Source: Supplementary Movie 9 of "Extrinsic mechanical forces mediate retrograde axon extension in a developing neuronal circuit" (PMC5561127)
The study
The authors film the olfactory placode, a cluster of neurons next to the brain, as it takes shape in living zebrafish embryos (about 12 to 24 somites). They track cells and disturb the cytoskeleton to test what moves the cells.

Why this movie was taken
It tests the role of Rac, a small GTPase that regulates actin polymerisation, in individual cells. Cells carrying dominant-negative Rac (DN-Rac) were transplanted into a host embryo, so only some cells are affected. Green is ngn1:gfp, which labels early-born placode neurons and also some brain cells. Magenta appears nuclear and probably marks the transplanted DN-Rac cells; the exact label is not stated in the text available. Single panel after a title card, probably a dorsal view of the head. The paper gives 10 min between frames; the printed clock reads 800 min at the end. Imaging was at about 22 °C. The white arrow was added by the authors. Scale not known.

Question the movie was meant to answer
How do DN-Rac cells move and where do they end up, along the anteroposterior axis and towards or away from the brain, compared with the rest of the placode?

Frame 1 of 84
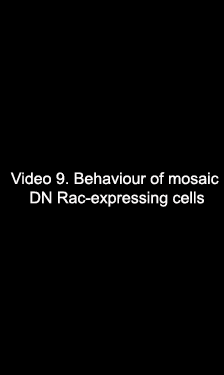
The olfactory placode forms beside the developing brain, as young neurons that begin spread along the brain's flank gather into a compact cluster. From other work in zebrafish, cells from the anterior and posterior ends of this domain converge along the anteroposterior axis, while cell bodies also shift laterally, away from the brain, as their axons stay anchored near the brain surface and lengthen. Here ngn1:gfp should report the early-born neurons, along with some brain cells.

A cell could make these movements by crawling, or it could be pushed or pulled by its neighbours. Rac bears on that choice: active Rac switches on branched actin assembly, which drives protrusions, and dominant-negative Rac generally blocks this by tying up the exchange factors that activate it. Because only the transplanted cells carry DN-Rac, their neighbours should keep normal actin control. If a DN-Rac cell fails to converge among moving neighbours, it probably needs its own Rac; if it still moves laterally, outside forces or Rac-independent activity could be carrying it. Altered adhesion could also affect either outcome.

The movie has not yet shown the tissue: this frame is a title card naming mosaic DN-Rac cells, so the placode's starting state and the position of the transplanted cells remain unknown.

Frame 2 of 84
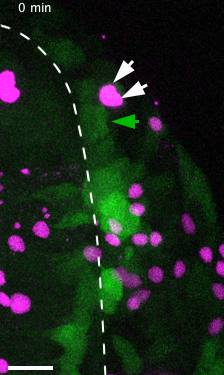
The placode neurons are still strung out along the brain's flank at 0 min, so convergence has much of its distance left to cover. The ngn1:gfp cells run beside the dashed line, which probably marks the brain's edge: a dim anterior strand, a brighter central group, and a separate posterior patch that may or may not belong to the placode. The weaker anterior signal could mean that these neurons switched on the reporter later, or that they lie at another depth.

The donor cells are scattered through brain and surrounding tissue, so most of these nuclei cannot report on placode movement. The useful ones are the pair at the anterior end (white arrows). Their nuclei coincide with ngn1:gfp signal at least as bright as the strand beside them, so they are probably early-born neurons themselves rather than bystanders. The other arrow probably marks an unlabelled host neuron nearby, a built-in control starting at almost the same position. If the control moves posteriorly while the pair lags, convergence would appear to need Rac within the cell. This first image shows positions only; no movement can be judged yet.

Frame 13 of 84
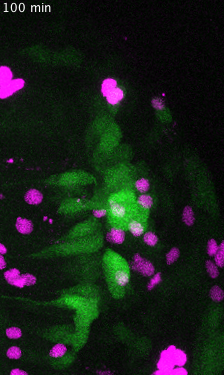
The anterior placode neurons are converging posteriorly and leaving the DN-Rac pair behind. At 0 min the pair lay beside the front of the ngn1:gfp strand; by 100 min the strand's front has drawn back toward the central cluster, opening a gap of about one nucleus diameter, while the pair has hardly moved. The host neuron marked as a control cannot be followed with certainty, but it probably lies within this retreating strand.

At about 60 min one DN-Rac nucleus stretched toward the strand, then rounded up and returned by 100 min. The departing neighbours may have tugged on it through adhesions that later gave way, or the cell may have made a brief attempt of its own. Either way, no lasting movement followed, which favours a need for Rac within the cell, though weakened adhesion remains possible.

The posterior patch has edged anteriorly, about as far as nearby brain nuclei, and from about 60 min a donor nucleus from its lateral side comes to overlap it, so not every donor cell is left out. Lateral to the patch, another donor nucleus condenses into a bar at 100 min, probably a metaphase plate. In the brain, ngn1:gfp cells brighten and taper medially, suggesting ongoing neuronal differentiation.

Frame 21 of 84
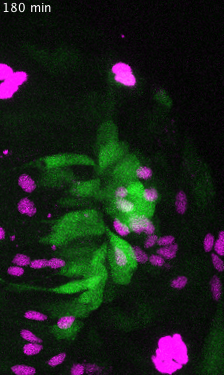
The anterior placode neurons hold back against a forward-moving tissue while the DN-Rac pair falls further behind. By 180 min the gap to the strand's front has roughly tripled, mainly because the pair moves anteriorly by well over one nucleus diameter while the strand's front draws back only slightly. Brain and placode nuclei advance by a little under one diameter, but lateral donor nuclei barely move, so this is regional movement and not whole-head drift. In other work, ngn1:gfp brain cells also move anteriorly at this stage (PMC11666240). The pair moves farther than these neighbours, so it may be carried or pushed forward as well as failing to converge.

The pair also shifts laterally by about one nucleus diameter, mostly after about 130 min. More lateral donor nuclei do not share this, a first hint that lateral displacement can proceed without normal Rac activity. One of the pair has become bright in ngn1:gfp, so its reporter expression proceeds despite DN-Rac.

At the posterior end, the ngn1:gfp patch closes on the cluster with its donor nucleus inside. Several donor nuclei that fringed the central cluster now overlap it, so other DN-Rac cells can lie within the gathering placode.

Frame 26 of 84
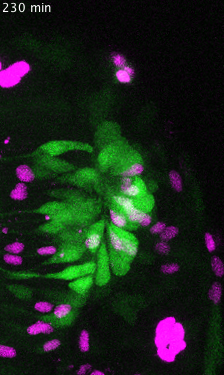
The anterior placode neurons have nearly stopped drawing back. The strand's front holds its place while nearby brain nuclei move slightly anteriorly, so any remaining convergence is slow. The DN-Rac cells stay stranded ahead and do not continue their outward shift, so that earlier hint of lateral movement remains unconfirmed. From 220 min the more anterior nucleus dims and becomes ragged, and a third nucleus shows beside the one with bright ngn1:gfp, so the group is no longer simply a pair. This could be mitosis, fragmentation in a dying cell or a change in depth that uncovers another cell; if a cell is dying, its later position would say little about Rac and migration.

Meanwhile, a DN-Rac nucleus in the brain moves laterally between 190 and 220 min, outpacing its neighbours and coming to overlap a bright ngn1:gfp cell at the brain's edge. It probably travels within an elongated neuroepithelial cell toward the basal surface, by translocation that tolerates reduced Rac activity. In the central cluster, two DN-Rac nuclei shift medially, so cell bodies there do not all move outward.

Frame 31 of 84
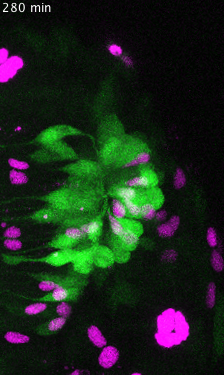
The rear of the placode draws in while its neurons bulge away from the brain. Elongated posterior ngn1:gfp cells shorten and round up, moving anteriorly farther than the front of the cluster, and lateral cells push outward with their narrow ends still pointing toward a common medial site. That shape would fit cell bodies retreating from anchored axons, though no axon is resolved here. Posterior brain nuclei advance about as far while lateral donor nuclei stay put, so forward movement of the brain and adjoining tissue may carry much of the rear's convergence. DN-Rac nuclei within the cluster stay among their neighbours, showing that they can be carried or retained there.

The anterior DN-Rac cells remain stranded, with no net lateral gain. The cell with bright ngn1:gfp loses both markers together by 280 min, while the more anterior nucleus, weak in the reporter, becomes compact. Joint loss of two separate labels points to a change in depth, and makes the death or mitosis I raised less likely. It also means that the nuclei in view are no longer certainly the two first marked.

In the brain, two more DN-Rac nuclei move toward its lateral edge, supporting Rac-tolerant nuclear translocation.

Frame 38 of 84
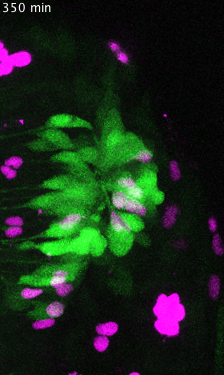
Convergence has largely run its course. The placode's front and rear edges advance by similar amounts, roughly with the posterior brain nuclei, while donor nuclei lateral to the placode barely move; this is forward movement shared with the brain rather than further gathering. The placode's outer edge also holds nearly still. The visible DN-Rac cells remain ahead without rejoining the main cluster. Their nuclei are both dim and slender at 350 min, and the bright ngn1:gfp seen earlier has not returned, so the first marked cells probably still lie at another depth. A dim, narrow ngn1:gfp strand reaches forward from the placode almost to the group, so some neurons or their processes still bridge the space.

Inside the cluster the DN-Rac nuclei still rearrange: the front one rounds up and edges laterally while the next one shifts medially. Such mixed movements argue against one uniform outward pull on these cells.

A dark cleft now separates the placode's rear from the brain's ngn1:gfp cells. The rounded cells medial to it appear to belong with the brain, so I may have counted some as placode earlier. In the posterior brain, one DN-Rac nucleus moves laterally, mainly between 300 and 330 min, while another nearer the cleft slips back medially. Rac-tolerant nuclear translocation therefore probably runs both ways.

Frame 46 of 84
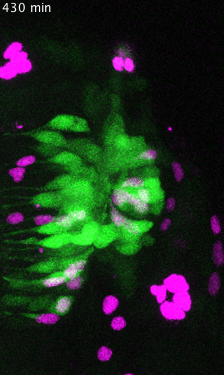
The placode itself stays nearly stationary, its outer edge and DN-Rac nuclei holding place, so convergence remains essentially complete. The two visible DN-Rac nuclei of the stranded group draw posteriorly by about one nucleus length, gradually after about 380 min, with the front nucleus coming alongside the other. Surrounding donor nuclei do not share this shift, so drift is an unlikely cause. It could be late, slow movement or local rearrangement, but they still sit well ahead of the main cluster. Both are weaker in ngn1:gfp than the cell that faded from view by 280 min, and a third, hazy donor signal lies in front of them from about 400 min, so they may not be the two cells first marked.

Donor cells remain able to divide. Behind the placode, one condenses at 380 min, separates its chromosomes by 390 min and leaves two rounded nuclei; lateral to the cluster, another forms a plate-like bar at 400 min and two smaller nuclei by 420 min. The anterior group's failure therefore need not reflect general sickness.

Nuclear translocation continues in the brain: one DN-Rac nucleus jumps laterally between 400 and 420 min. The cleft behind the placode narrows as rounded brain neurons meet its rear, at least in projection, so the boundary there is less clear than I suggested.

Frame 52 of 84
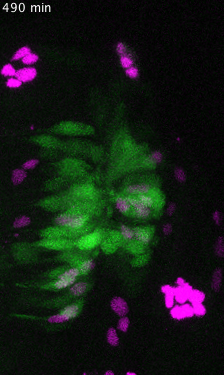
The DN-Rac cells ahead of the placode still do not rejoin it, so their late posterior movement was not the start of delayed convergence. The haze in front of the two sharp nuclei resolves into a third compact nucleus by about 470 min, with no mitotic figure, so it probably came from another depth. It carries slightly more ngn1:gfp than the two behind it, and could be one of the cells first marked. The trio lines up along the anteroposterior axis, but its rear nuclei move no farther than the placode does.

Placode cells still rearrange locally. The stretched DN-Rac nucleus at the rear rounds up and shifts posterolaterally as the cleft in front of it widens. The rearmost ngn1:gfp cell also moves backward and outward, and the front DN-Rac nucleus moves laterally although the outer edge barely does. DN-Rac nuclei can thus still change place there, perhaps moved by neighbours.

In the brain, a DN-Rac nucleus moves laterally into the ngn1:gfp group. Both markers dim together at 490 min, so this is probably imaging, not reporter loss.

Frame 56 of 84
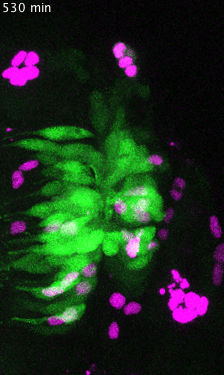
A fast, strongly labelled cell, or labelled material carried by one, leaves the clump posterolateral to the placode and invades the ngn1:gfp group behind the cleft, at least in projection. It stretches toward the group by 510 min, overlaps it at 520 min and has moved further medially by 530 min, leaving a small fragment near the group's outer edge. Placode neurons never moved this quickly here, so this is not delayed convergence. Its speed, changing shape and the fragments around the clump suggest a macrophage carrying debris from dying donor cells. A motile donor cell remains possible, so this marker alone cannot prove that it is a DN-Rac cell.

Lateral to the placode, one donor nucleus gives way to two small, adjacent nuclei at 530 min, probably another division.

The anterior DN-Rac trio stays stranded, and the placode shows no new convergence or outward bulging. Both markers brighten together at 530 min, so probably neither has increased in expression.

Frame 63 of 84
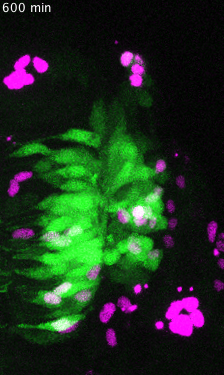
The fast, strongly labelled body now crosses the cleft into the main placode. It pauses and rounds up in the rear ngn1:gfp group until about 570 min, reaches the main cluster's rear by 580 min, then passes among its cells by 600 min. The resident DN-Rac nucleus it had overlapped stays behind in the rear group. This wandering route still fits a debris-carrying phagocyte better than a converging neuron, though a motile donor cell cannot be excluded. Small fragments also scatter medially from the posterolateral clump, probably debris carried or released by other cells.

The anterior DN-Rac cells number at least four: the faint haze beside the front nucleus resolves from 540 min, without a mitotic figure. The front two carry clear ngn1:gfp and the two behind them less, so the stranded group includes cells that have switched on the neuronal reporter. They shift posteriorly with the placode's front, brain and lateral nuclei, so this is shared drift and the gap hardly closes. They also move outward by less than one nucleus diameter, farther than most placode nuclei do, which leaves the cause open.

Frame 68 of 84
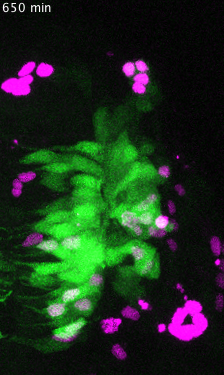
The placode holds its overall form while the fast, strongly labelled body passes through it. From the interior at 600 min, this body reaches the outer edge by 650 min, pausing around 620–630 min and then jumping outward. The DN-Rac nuclei around it do not make the same excursion. It remains compact and has now entered, crossed and almost left the cluster, which further favours a wandering phagocyte with ingested debris over a converging neuron.

The four anterior DN-Rac cells stay stranded: they shift posteriorly about as far as the placode front and brain nuclei, so the gap does not close. The rear ngn1:gfp group still remodels into an arch that tapers toward the brain, while its outer DN-Rac nucleus slips posteromedially. This is local rearrangement rather than outward displacement.

Behind the placode, one donor nucleus rounds up, then brightens and becomes knobbly from 640 min. It may be entering mitosis, but with fragments nearby, death or engulfed debris remains possible.

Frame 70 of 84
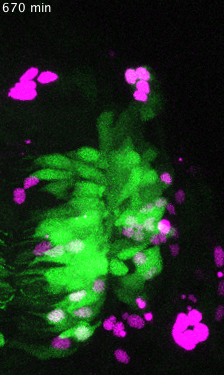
The anterior DN-Rac cells remain excluded from the placode: all four move posteriorly about as far as its front, its rear and nearby brain nuclei, so this is shared drift and the gap does not close. The fast, strongly labelled body stops wandering too, moving with the outer edge.

The rear ngn1:gfp group keeps remodelling. Its arch was not one tapering structure, as I implied, but at least two cells: a medial one rounds up beside the brain and separates from a slender anterior one, perhaps as they lose contact.

In the posterior brain, a stretched ngn1:gfp cell overlapping donor nuclei rounds up laterally by 670 min, leaving a DN-Rac nucleus medial to it. This again suggests fast nuclear translocation, between 660 and 670 min.

Behind the placode, the knobbly donor nucleus becomes granular at 660 min and gives two adjacent lumpy bodies at 670 min. This favours condensation followed by division, but their irregular shape leaves fragmentation possible.

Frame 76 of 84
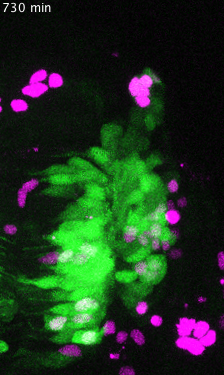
The DN-Rac cells ahead of the placode remain stranded. They crowd together but move posteriorly no farther than the placode's front, and outward no more than its lateral nuclei, so neither delayed convergence nor independent lateral movement appears. Dim ngn1:gfp cells without visible donor signal lie between the group and the main cluster and beside the group, with a thin wisp at its anterior edge from about 700 min. Some probable host neurons therefore also remain ahead of the main cluster, which weakens the reading that only DN-Rac cells are held back.

Behind the placode, the lumpy pair becomes two oval, evenly textured nuclei by about 690–700 min and moves apart. This favours division over death. By contrast, a neighbouring bilobed body rounds into a compact, bright sphere, which could be debris or a dying cell.

The presumed phagocyte had not stopped, as I wrote: it hops forward along the placode's outer edge between 670 and 680 min, then stays there.

In the brain, DN-Rac nuclei overlap and then separate, and one at the lateral edge shifts posteromedially, consistent with continued Rac-tolerant nuclear translocation.

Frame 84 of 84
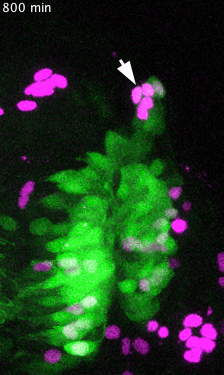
The DN-Rac cells at the anterior end finish stranded. They move posteriorly about as far as the placode's front and its outer nuclei, so this is again shared drift. The wisp rounds into a cell carrying both ngn1:gfp and dim donor signal, making at least five donor cells here; the front ones clearly carry the neuronal reporter and the rear ones carry less. Because neighbouring reporter-positive neurons left early, their failure supports a need for Rac within the cell for convergence, though altered adhesion remains possible. Neurons without visible donor signal also lie just behind them, so lagging is not unique to donor cells. The group ends clear of the brain's edge, roughly in line with the placode's middle. It has moved outward by nearly three nucleus diameters since 0 min, but the brain–placode boundary moved outward by about two, so most of this need not be its own movement.

Inside the placode, DN-Rac nuclei gather into a mediolateral row by 760 min and hold it. The rear ngn1:gfp cells close up against the main cluster, while one DN-Rac nucleus slips posteriorly past its neighbours, again local rearrangement. DN-Rac therefore does not exclude every donor cell from the placode.

Medially in the brain, dim ngn1:gfp cells become visible, through new expression or a change in depth.

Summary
The olfactory placode forms as young neurons along the brain's flank converge along the anteroposterior axis and their cell bodies take up positions lateral to the brain. At 0 min the ngn1:gfp neurons were strung out. By 100 min the anterior neurons had drawn back toward the centre, leaving neighbouring DN-Rac cells behind, and this retreat had nearly stopped by 230 min. The rear drew in until about 280 min, largely in step with the brain, while lateral cells bulged outward. Convergence was essentially complete by 350–430 min. Until about 350 min brain and placode moved anteriorly while lateral tissue, after 100 min, barely did, in line with the forward movement of ngn1:gfp brain cells known from other work (PMC11666240). Later, especially from about 530 min, the whole field drifted posteriorly. The placode then kept its overall form while cells inside rearranged.

The anterior DN-Rac group, first marked as two ngn1:gfp-positive cells, seen as three nuclei by 220 min and finally at least five, never rejoined the main cluster. Other donor cells lay inside the placode, lining up mediolaterally by 760 min. In the brain, DN-Rac nuclei kept shifting between medial and lateral positions, and some donor cells outside the placode divided, so the donor population was not generally unhealthy.

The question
Partly answered. Along the anteroposterior axis, the anterior DN-Rac cells fail to converge: they start beside the strand's front with comparable ngn1:gfp (frame 2), are left behind (frames 13 and 21) and finish anterior to the main cluster (frame 84). Because the marked cells are reporter-positive like the neighbours that leave, a different cell fate is a less likely explanation, and a need for Rac within each cell is supported; altered adhesion could contribute. Two things weaken this. Neurons without visible donor signal also lie just behind the group at the end, and in the study's untreated embryo (Supplementary Movie 2) one or two stragglers still sit close in front of the placode at 490 min. Away from the brain, the cells end roughly level with the placode's middle. They moved outward by nearly three nucleus diameters, but the brain–placode boundary moved by about two, so lateral displacement is not obviously blocked, yet the net gain is small and its cause unresolved. The reporter-bright cell left view around 280 min and a similar one reappeared by 530 min, so identities are uncertain. Few cells and no wild-type donor cells also limit the conclusion. The host control cell could not be followed reliably.

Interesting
1. The stranded cells form a tight group with stronger donor signal than most donor nuclei inside the placode (frames 68 and 84). DN-Rac dose might set which cells are excluded, or these cells might preferentially adhere. Low confidence: depth affects brightness, and starting position differs. Measure DN-Rac per cell, and compare with wild-type donors and altered cadherin levels.

2. A strongly labelled body leaves a donor clump at 510–530 min, enters the main placode by 580–600 min and reaches its outer edge by 650 min. A macrophage carrying donor debris is moderately likely; a motile donor cell remains possible. Film with a macrophage reporter and death marker, or deplete macrophages.

3. Brain cells with donor nuclei carry ngn1:gfp, and several taper medially (frames 46–84), while donor nuclei move both ways. In zebrafish retina, such nuclear movements are mostly stochastic and driven mainly by actomyosin (PMC2791877), so they may tolerate reduced Rac activity. Moderate confidence in the movement, less in Rac independence, since inhibition is unmeasured. Combine membrane labelling, a Rac activity sensor and wild-type donors.

